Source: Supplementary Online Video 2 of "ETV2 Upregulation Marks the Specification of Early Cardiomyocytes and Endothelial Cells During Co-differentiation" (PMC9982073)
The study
The authors differentiate human induced pluripotent stem cells (NCRM1 line) in a monolayer protocol meant to produce endothelial cells and cardiomyocytes together. They made a reporter line in which nuclear mCherry is expressed from the ETV2 locus, and use it with the endothelial surface marker CD144 to sort subpopulations and follow what they become.

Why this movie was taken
On day 7 cells were sorted by flow cytometry, then replated on Matrigel and cultured further with VEGF, up to day 18. The movie compares two sorted populations side by side. Left: SP (ETV2-mCherry positive, CD144 negative). Right: DN (negative for both). The labels give the status at sorting. The images are greyscale transmitted light, with no fluorescent marker shown. Scale bar in each panel, apparently 275 µm. The exact day of filming, frame interval and playback speed are not stated, and no clock is printed.

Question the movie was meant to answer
How do the cultures grown from the two sorted populations look and behave, and do they differ?

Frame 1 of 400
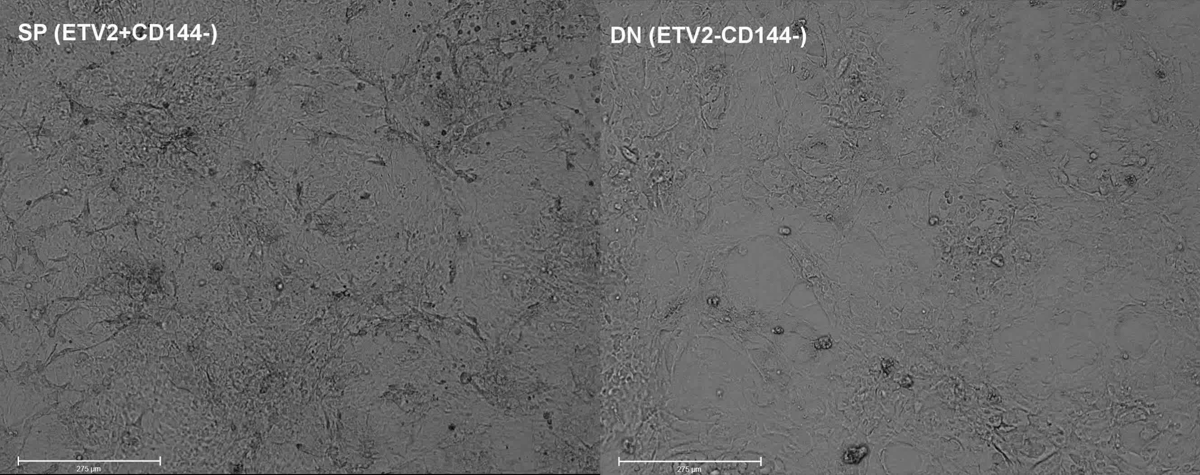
These cultures grew from mesoderm-derived human cells sorted at a branch point between endothelial and cardiac fates. ETV2 is an ETS-family transcription factor, known from other work to switch on briefly in cardiovascular mesoderm and to drive endothelial genes, including the one for CD144 (VE-cadherin), the adhesion protein of endothelial junctions. SP cells had therefore activated the ETV2 locus without yet showing that junctional protein, so they may have been on their way to endothelium or still able to become something else. DN cells showed neither marker and could include cardiac, stromal or other progenitors. Matrigel gives both populations a laminin-rich substrate, and VEGF favours any endothelial cells present. The test is what each population becomes; cardiomyocytes would reveal themselves by rhythmic contraction, which a single frame cannot show.

At this point the SP cells form a nearly continuous, granular layer, with denser, probably multilayered patches linked by elongated cells and thin strands. The DN cells are less evenly distributed: clusters and spread, flattened cells border smooth areas that are either bare matrix or covered by very thin cells. Rounded cells and clumps on top are probably dying or loosely attached. Differences in seeding density or survival after sorting could also explain this contrast, and shape alone does not establish identity.

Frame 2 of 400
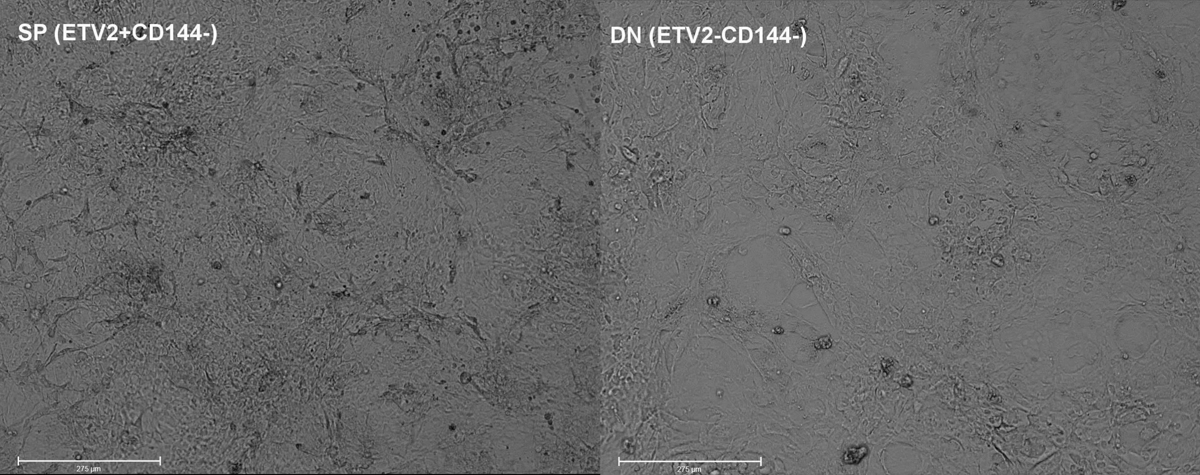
Both cultures may already be under changing tension over this single frame step. In the SP layer, the rounded dark cell beside the lower dense patch and cells in the crowded area beyond that patch shift by about 3-4 µm, roughly toward the upper dense patch, while the strands farther across shift by a micrometre or less. A gradient like this means strain inside a connected sheet, not drift of the field. In the DN culture, the cell-rich band around the dark clumps shifts by perhaps 1 µm, and the smooth areas hold still. Relaxing muscle or slow non-muscle pulling could do either; one step of unknown duration cannot separate them.

The DN layer also looks more continuous than it first seemed. Faint rounded outlines, possibly nuclei or cell margins, and fine fibre-like edges now show in areas between the clusters that looked nearly blank, because the image is sharper rather than because cells have grown. Thin, well-spread cells therefore probably cover at least part of those areas, though the smoothest patches could still be bare matrix.

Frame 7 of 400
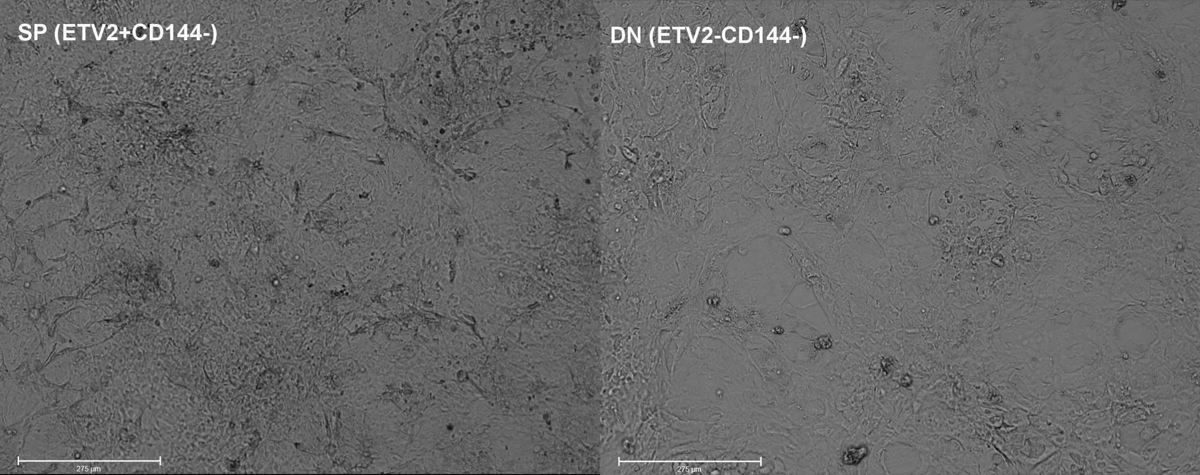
The SP layer creeps as a connected sheet, roughly toward the upper dense patch. The rounded dark cell beside the lower dense patch and the crowded area beyond it move by about 6 µm; below the central strand, the rounded cell with a trailing process moves by about 7 µm and its neighbouring clump by about 5 µm, while the upright dark cell above the strand moves by about 2 µm. Such uneven displacement fits cells carried in a stretched layer rather than a shift of the whole field. The dense patches neither tighten nor spread measurably, so the movement looks more like passive recoil than local shortening, though a pull from outside the field is possible. It does not reverse here and cannot be called a beat.

Part of the DN culture moves too. In the cell-rich band around the dark clumps, cells separate by about 1-2 µm and then stop, as if a local contraction were letting go, while the smooth areas stay still. This hints at contractile cells in DN as well, but one small movement without a repeat could also be slow non-muscle relaxation.

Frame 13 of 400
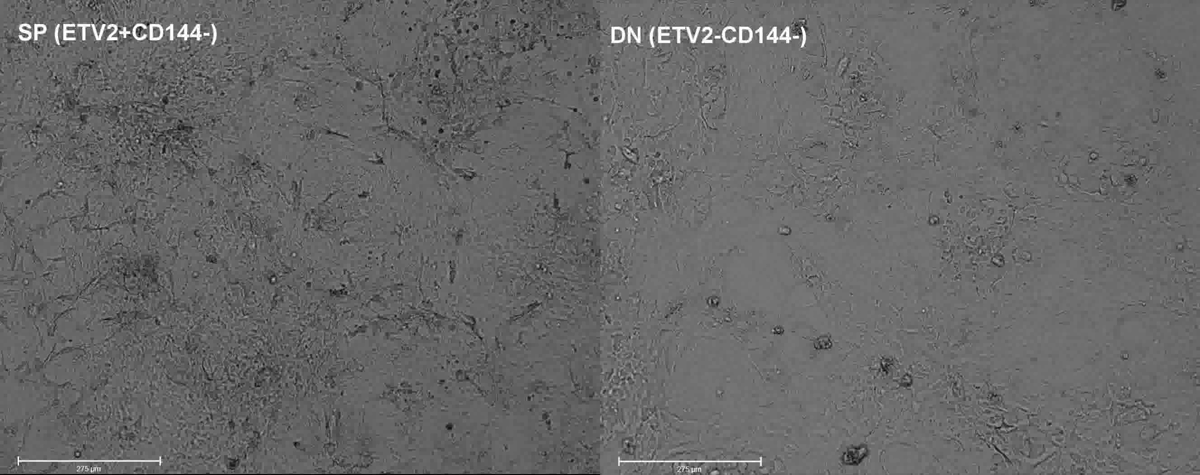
The SP layer begins to shorten locally. From about frame 10, cells on the outer flank of the upper dense patch draw together, losing about 6% of their area, and the patch itself starts to tighten at the end of the interval. At the same time the rounded dark cell and a nearby bright cell beside the lower patch move faster, by about 7-10 µm, roughly toward the upper patch. The star-shaped cell between them follows by about 6 µm, while the upright cell above the central strand moves hardly at all, so tissue near the shortening flank is pulled most and the field has not simply drifted. Actomyosin in cardiomyocytes or in stromal cells could produce this tension; it has not reversed, so it does not establish a beat.

The cell with the trailing process and the clump below the central strand move only another 1-2 µm, as expected if they lie far from the pull.

The DN cells, including the band that had just loosened, now hold still at rest. The fainter cell texture in both cultures comes from compression and does not indicate thinning or loss of cells.

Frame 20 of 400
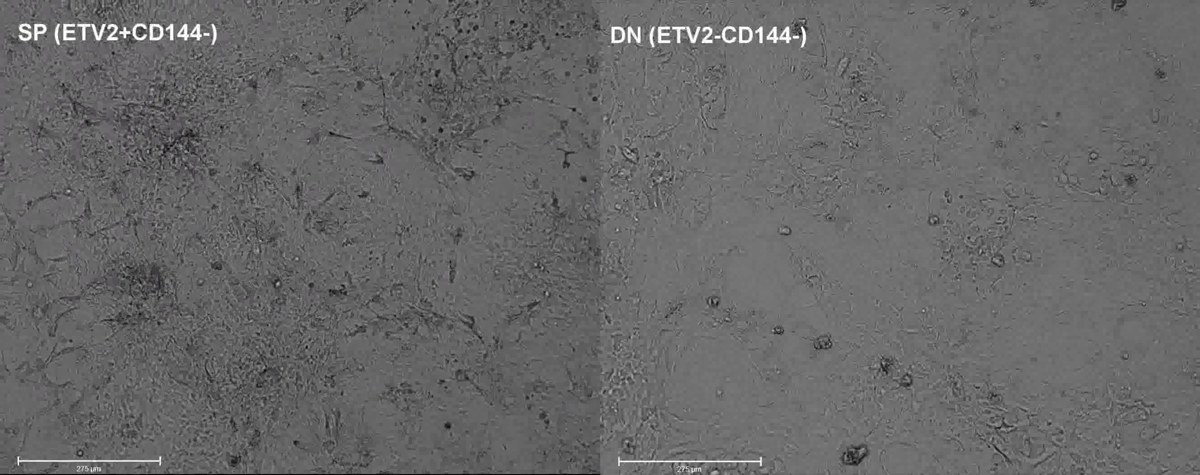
Part of the SP layer now contracts and begins to let go in sequence, the strongest sign so far of cardiomyocytes in this culture. The upper dense patch draws together, darkens and is about 13% smaller by frames 17-18, as its outer flank is already re-lengthening. The lower patch tightens almost as much about a frame later, and the crowded area beyond it starts to shorten last and is still shortening at the end, by when the upper patch has largely re-expanded. The rounded dark cell first finishes its approach to the upper patch, then reverses at about frame 15 and travels about 20 µm the other way, toward the crowded area, so pulling in only one direction no longer explains its motion.

The star-shaped cell is carried along by about 10-15 µm, while the strands farther away shift by only 1-3 µm, which rules out stage drift. Sarcomeres shortening in successive groups of cardiomyocytes, dragging attached neighbours, would probably produce this travelling strain; stromal contraction is usually slower, but the frame interval is unknown. A repeat has not been seen, so rhythmic beating is not yet shown.

The DN cells remain still.

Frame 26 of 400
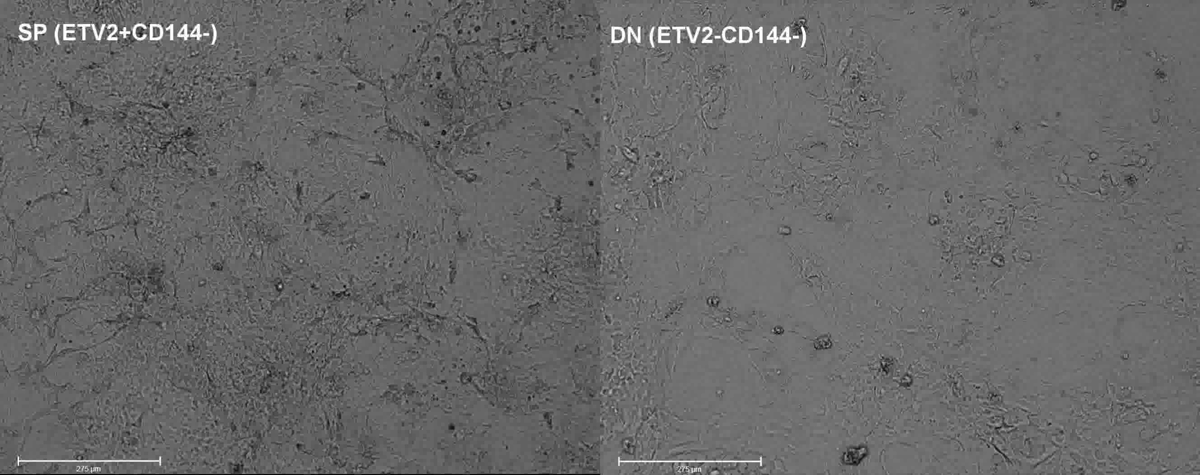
The contracting SP layer now finishes its contraction and relaxes. The lower dense patch, still about 10% compacted at first, regains its resting area by about frame 25. The crowded area beyond it reaches its tightest state at about frame 21-22, about 8% smaller, then loosens within three or four frames. Cell spacing, not only brightness, recovers, so the lightening at the end reflects real loosening even though compression sharpens the texture at the same moment. Falling calcium in cardiomyocytes would allow this release, although calcium was not imaged.

The rounded dark cell beside the lower patch is pulled a further 5-6 µm toward the crowded area, stops at about frame 23 and starts back by 2-3 µm as that area lets go. Cells below the central strand also swing about 10 µm the same way, so the strain has now reached the far side of the layer. The rounded cell has not yet returned to its position before the contraction, and rhythmic beating still needs a repeat.

The DN cells stay still until the last frame, when the first sub-micrometre shifts appear in some clusters.

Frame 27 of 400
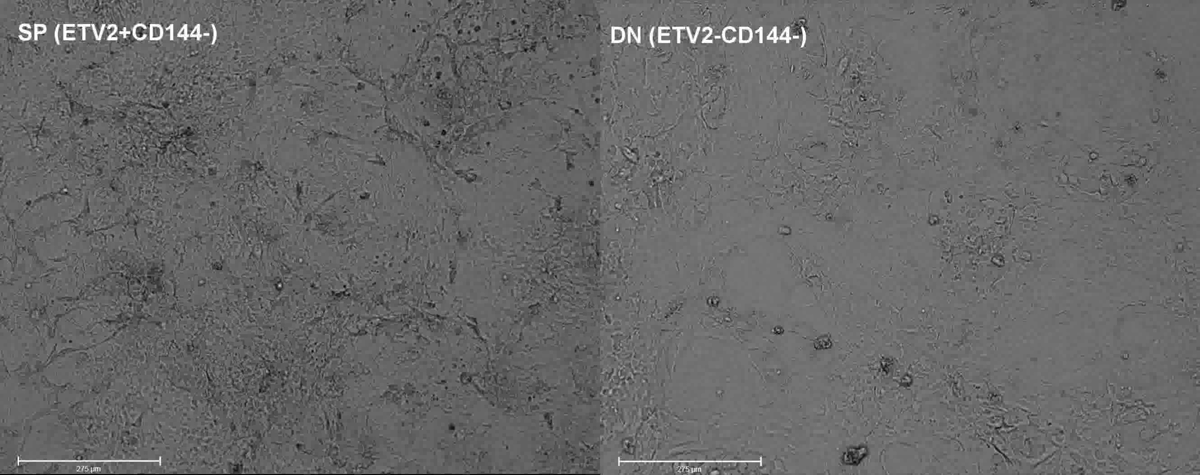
The contracting region of the SP layer has relaxed and now recoils slowly. Over this single frame step the rounded dark cell beside the lower dense patch, its bright neighbour and the star-shaped cell slip back by only 1-2 µm, and neither patch tightens or spreads. The patches and the crowded area beyond them have already regained their resting size, so the loosening noted before was real relaxation.

This is compatible with cardiomyocytes between beats, when calcium has been cleared and sarcomeres are relaxed, while the attached layer is still settling back elastically. One frame step cannot show whether another beat follows; a second abrupt displacement of the same cells would. In the DN culture, a few cells in the clusters shift by well under a micrometre, too little to interpret.

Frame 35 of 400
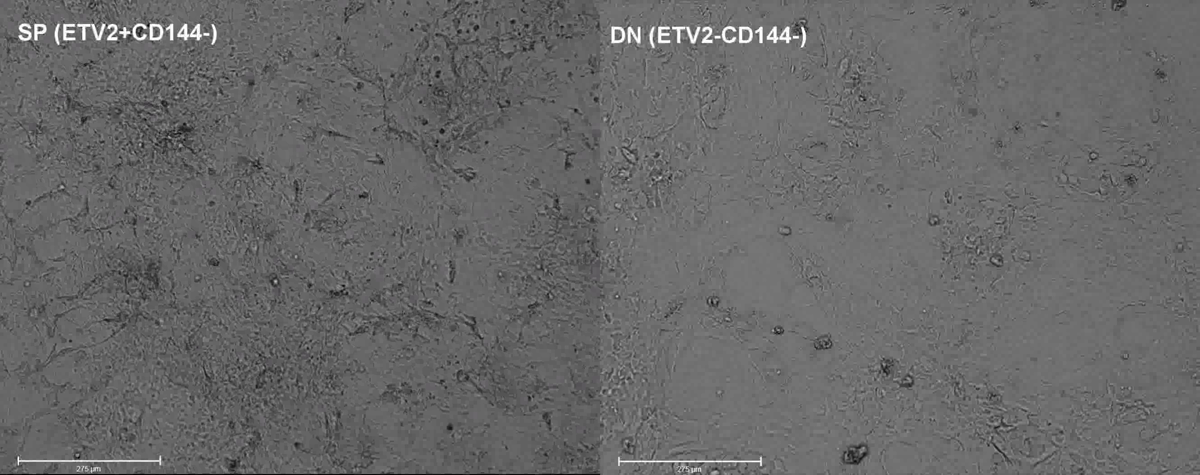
The SP layer slides back slowly, consistent with recoil after a contraction. The rounded dark cell beside the lower dense patch and its bright neighbour creep together, about 9-10 µm, back toward the upper patch, recovering well under half of the earlier excursion. The star-shaped cell follows by about 6 µm and the distant strands by less, so this is strain within a connected sheet. The dense patches keep their resting size throughout, which favours passive elastic recoil of stretched cells and matrix over a new local pull. Having drifted one way, been pulled the other and now turned back, these cells strengthen the case for cardiomyocytes, though a regular rhythm is not yet shown.

The DN culture now contracts as well, more weakly and only in its cell-rich areas. The clusters farthest from the dark clumps shift first, by about 2 µm; the middle cluster and then the band around the clumps follow, with cells converging by up to 3 µm, while the smooth areas stay still. Opposite movements on the two sides of the band mean local shortening, not drift. DN may therefore also contain cardiomyocytes, acting on a less connected layer; a repeat is needed to call it beating.

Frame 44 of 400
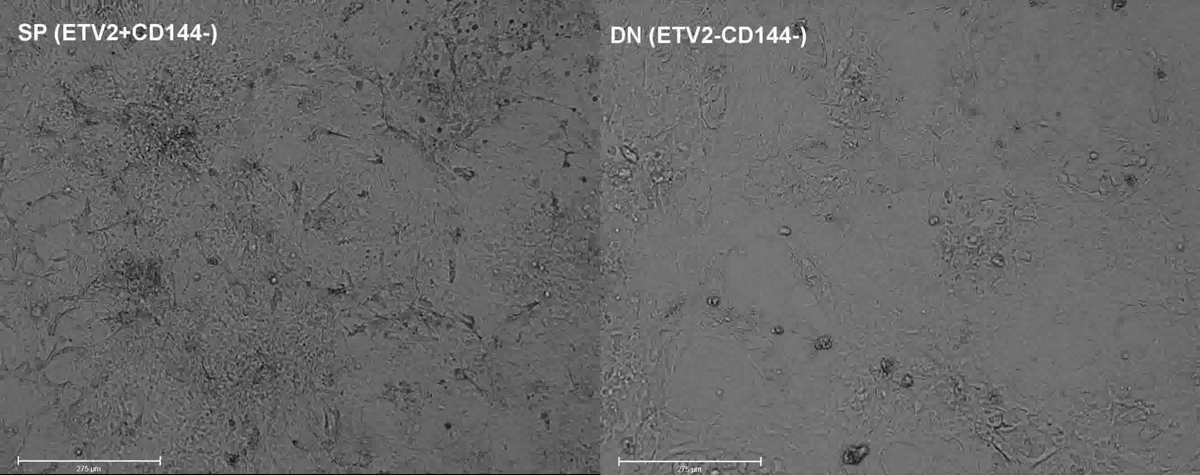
The SP culture contracts a second time, with the same order and direction as before, so cardiomyocyte beating is now the best explanation. The outer flank of the upper patch shortens first, from about frame 36, and the rounded dark cell beside the lower patch steps toward it by about 12 µm before stopping near frame 40. The upper patch then crowds and darkens, about 14% smaller by frame 44; the lower patch compacts with it or about a frame later; and the crowded area beyond starts to shorten as the rounded cell turns back.

The creep before this step, with the patches at resting size, was probably elastic recoil, whereas the final step coincides with active shortening upstream. The repeated order suggests excitation spreading through coupled cardiomyocytes, with calcium release triggering sarcomere shortening, although mechanical coupling or separate pacemakers could also explain the lag. Two contractions cannot establish a regular rhythm.

The DN contraction peaks at about frame 39, when the band around the dark clumps is about 5% smaller and some of its cells have moved 4 µm, then starts to relax. Its clusters farther away let go first, so this culture also shortens in sequence, independently of SP.

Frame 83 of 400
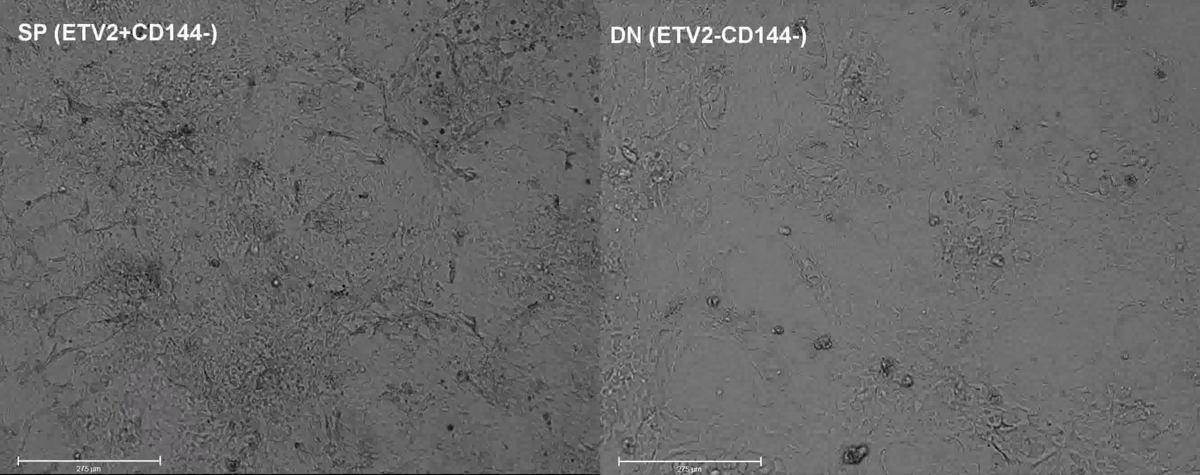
The SP culture beats a third time with the same sequence, and contractions now recur about every 25 frames, so rhythmic cardiomyocyte beating is well supported. The outer flank and upper patch crowd first, drawing the rounded dark cell and its bright neighbour toward them. These cells then swing back by about 27 µm as the upper patch re-lengthens and the crowded area beyond the lower patch shortens, and begin a slower return.

Fast shortening with slower recovery fits calcium release followed by its reuptake and export, with elastic recoil of the attached layer. The repeated order suggests a stable pacemaker and conduction path, though mechanical coupling remains possible. At matching phases the cells regain nearly the same positions, so beating is not visibly remodelling the layer. Some ETV2-positive sorted cells thus probably yielded cardiomyocytes.

The DN culture relaxes, rests and contracts again, starting at about frame 67 and peaking near frame 79, about 40 frames after its first contraction. Its cell clusters again shift by 2-4 µm in the same directions, with the band around the dark clumps last. DN cells therefore probably include cardiomyocytes too, with smaller movements and a rhythm of their own.

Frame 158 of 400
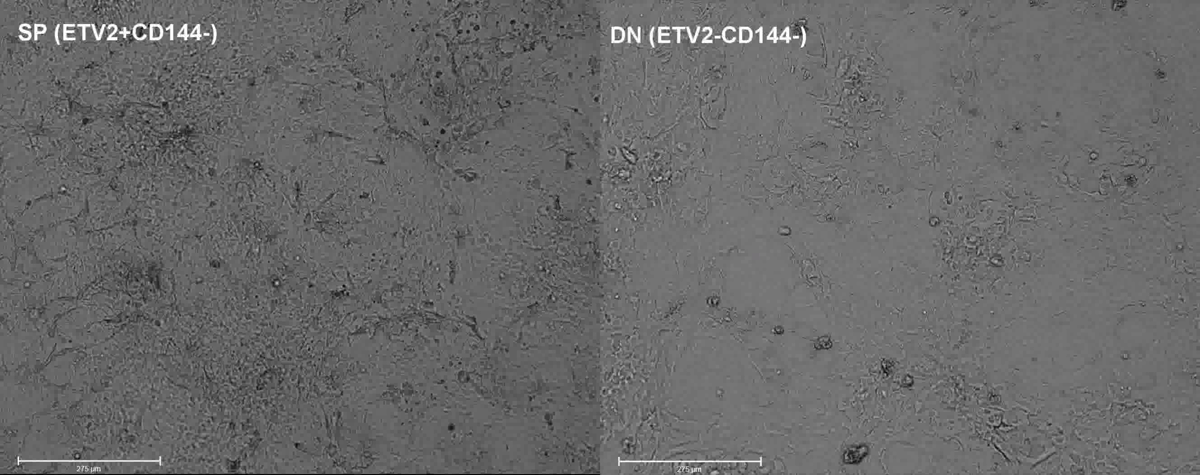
The SP cardiomyocytes keep beating at an essentially unchanged rhythm and amplitude. The sheet is at a similar phase of recovery at frames 83, 133 and 158, as expected for a cycle of about 25 frames, and the rounded dark cell beside the lower patch returns to within a few micrometres. In the latest cycle it moves toward the upper patch as that region crowds, then swings back by about 27 µm as the crowded area beyond the lower patch shortens, and begins returning.

The unchanged order and timing favour one dominant pacemaker driving coupled cells, probably through gap junctions, over independent pacemakers, which would tend to drift apart. Mechanical coupling still cannot be excluded. Intervals vary from beat to beat by one to three frames, more like living tissue than a short looped clip. The strands and dense patches keep their arrangement, so neither migration nor lasting matrix remodelling is evident.

The DN culture contracts once more in full, from about frame 106 to 127, and is near the peak of another contraction at the end. Movements stay at 2-4 µm and are confined to the cell-rich clusters; between contractions these rest for about half the cycle. Because the two cultures keep different periods, shared vibration of the stage cannot explain either.

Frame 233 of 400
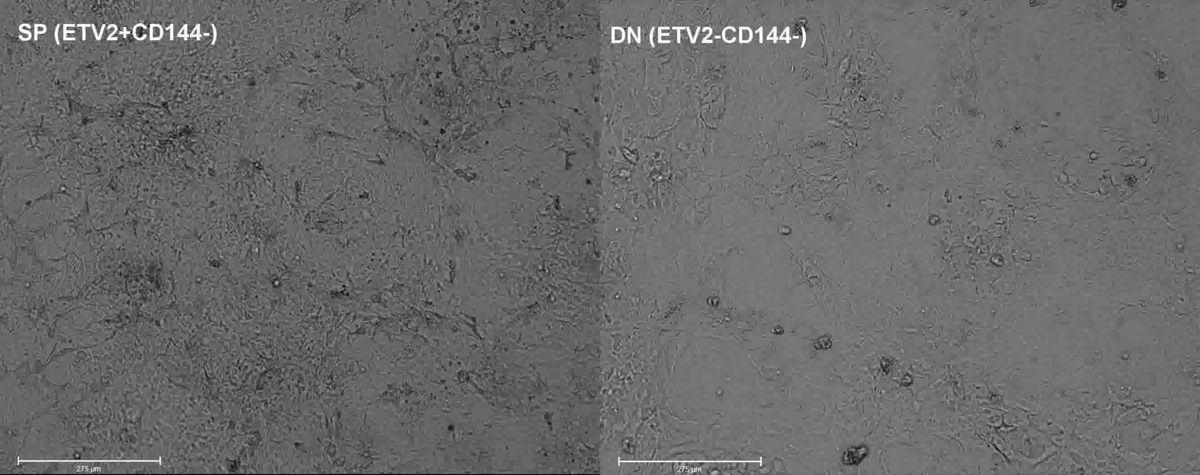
The SP cardiomyocytes sustain their rhythm: after three more beats, the sheet is back at the same recovery phase, and the rounded dark cell and its bright neighbour lie within a few micrometres of their previous positions. The latest swing is still about 27 µm, so there is no sign of fatigue, lasting compaction or tearing. In other work, human iPSC-derived cardiomyocytes pace themselves through coupled membrane and calcium clocks (PMC13466060), largely unopposed because stabilising inward-rectifier potassium current is weak (PMC10751953); that probably applies here.

The rounded cell's approach to the upper patch starts slowly, then quickens as the outer flank of that patch shortens, so the last step is probably an active pull. When shortening passes to the crowded area beyond the lower patch and the upper patch lengthens again, the cell is pulled back. The sheet thus works as a tug-of-war between regions that contract in turn.

The DN clusters finish one contraction, make another that starts near frame 188 and peaks near frame 201, and have just begun a third: at frame 233 the clusters farthest from the dark clumps are displaced by about 2 µm while the band around the clumps has barely moved. This lag, as before, fits spread from one part of the DN layer to another.

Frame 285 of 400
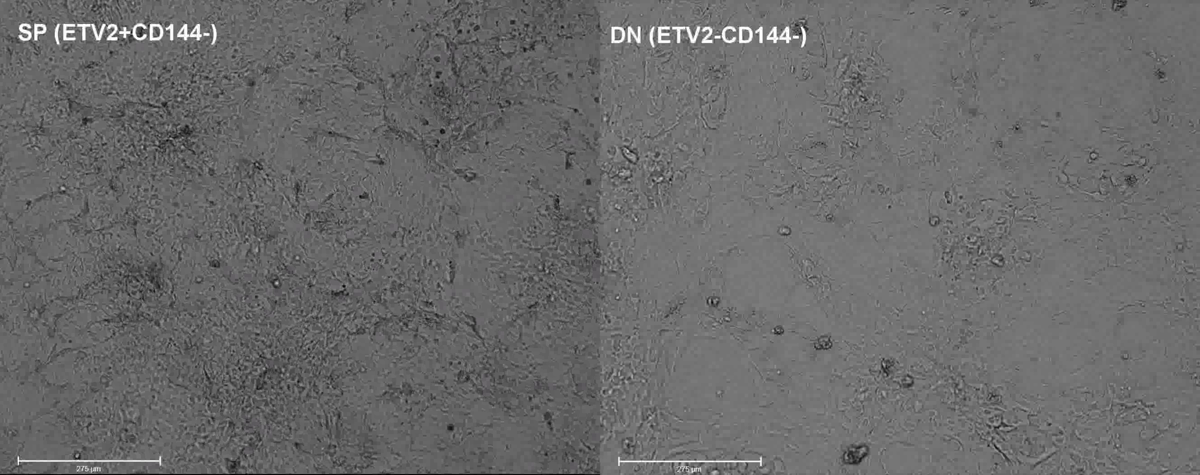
The SP cardiomyocytes keep beating with no sign of run-down. After two more cycles, the rounded dark cell, its bright neighbour and both dense patches are again in mid-recovery and within a few micrometres of their former places. In each beat the outer flank of the upper patch shortens first, the upper patch follows, the lower compacts almost together with it or slightly later, and the rounded cell swings about 27 µm before easing back. Such constancy implies that calcium stores refill and ATP supply keeps pace between beats.

The rounded cell's last approach step comes just before the upper patch clearly crowds, which fits a pull from the flank cells that are already shortening. The star-shaped cell also shifts by roughly 10-15 µm with each beat, probably being carried passively.

The DN clusters complete the contraction under way, peaking near frame 241, then contract again and are relaxing at frame 285. Their displacements are still about 2-4 µm, so DN too shows no run-down, but its movements remain several times smaller than those in SP and leave the smooth areas still. Fewer contractile cells, less continuous tissue or firmer attachment could explain this; the images cannot choose.

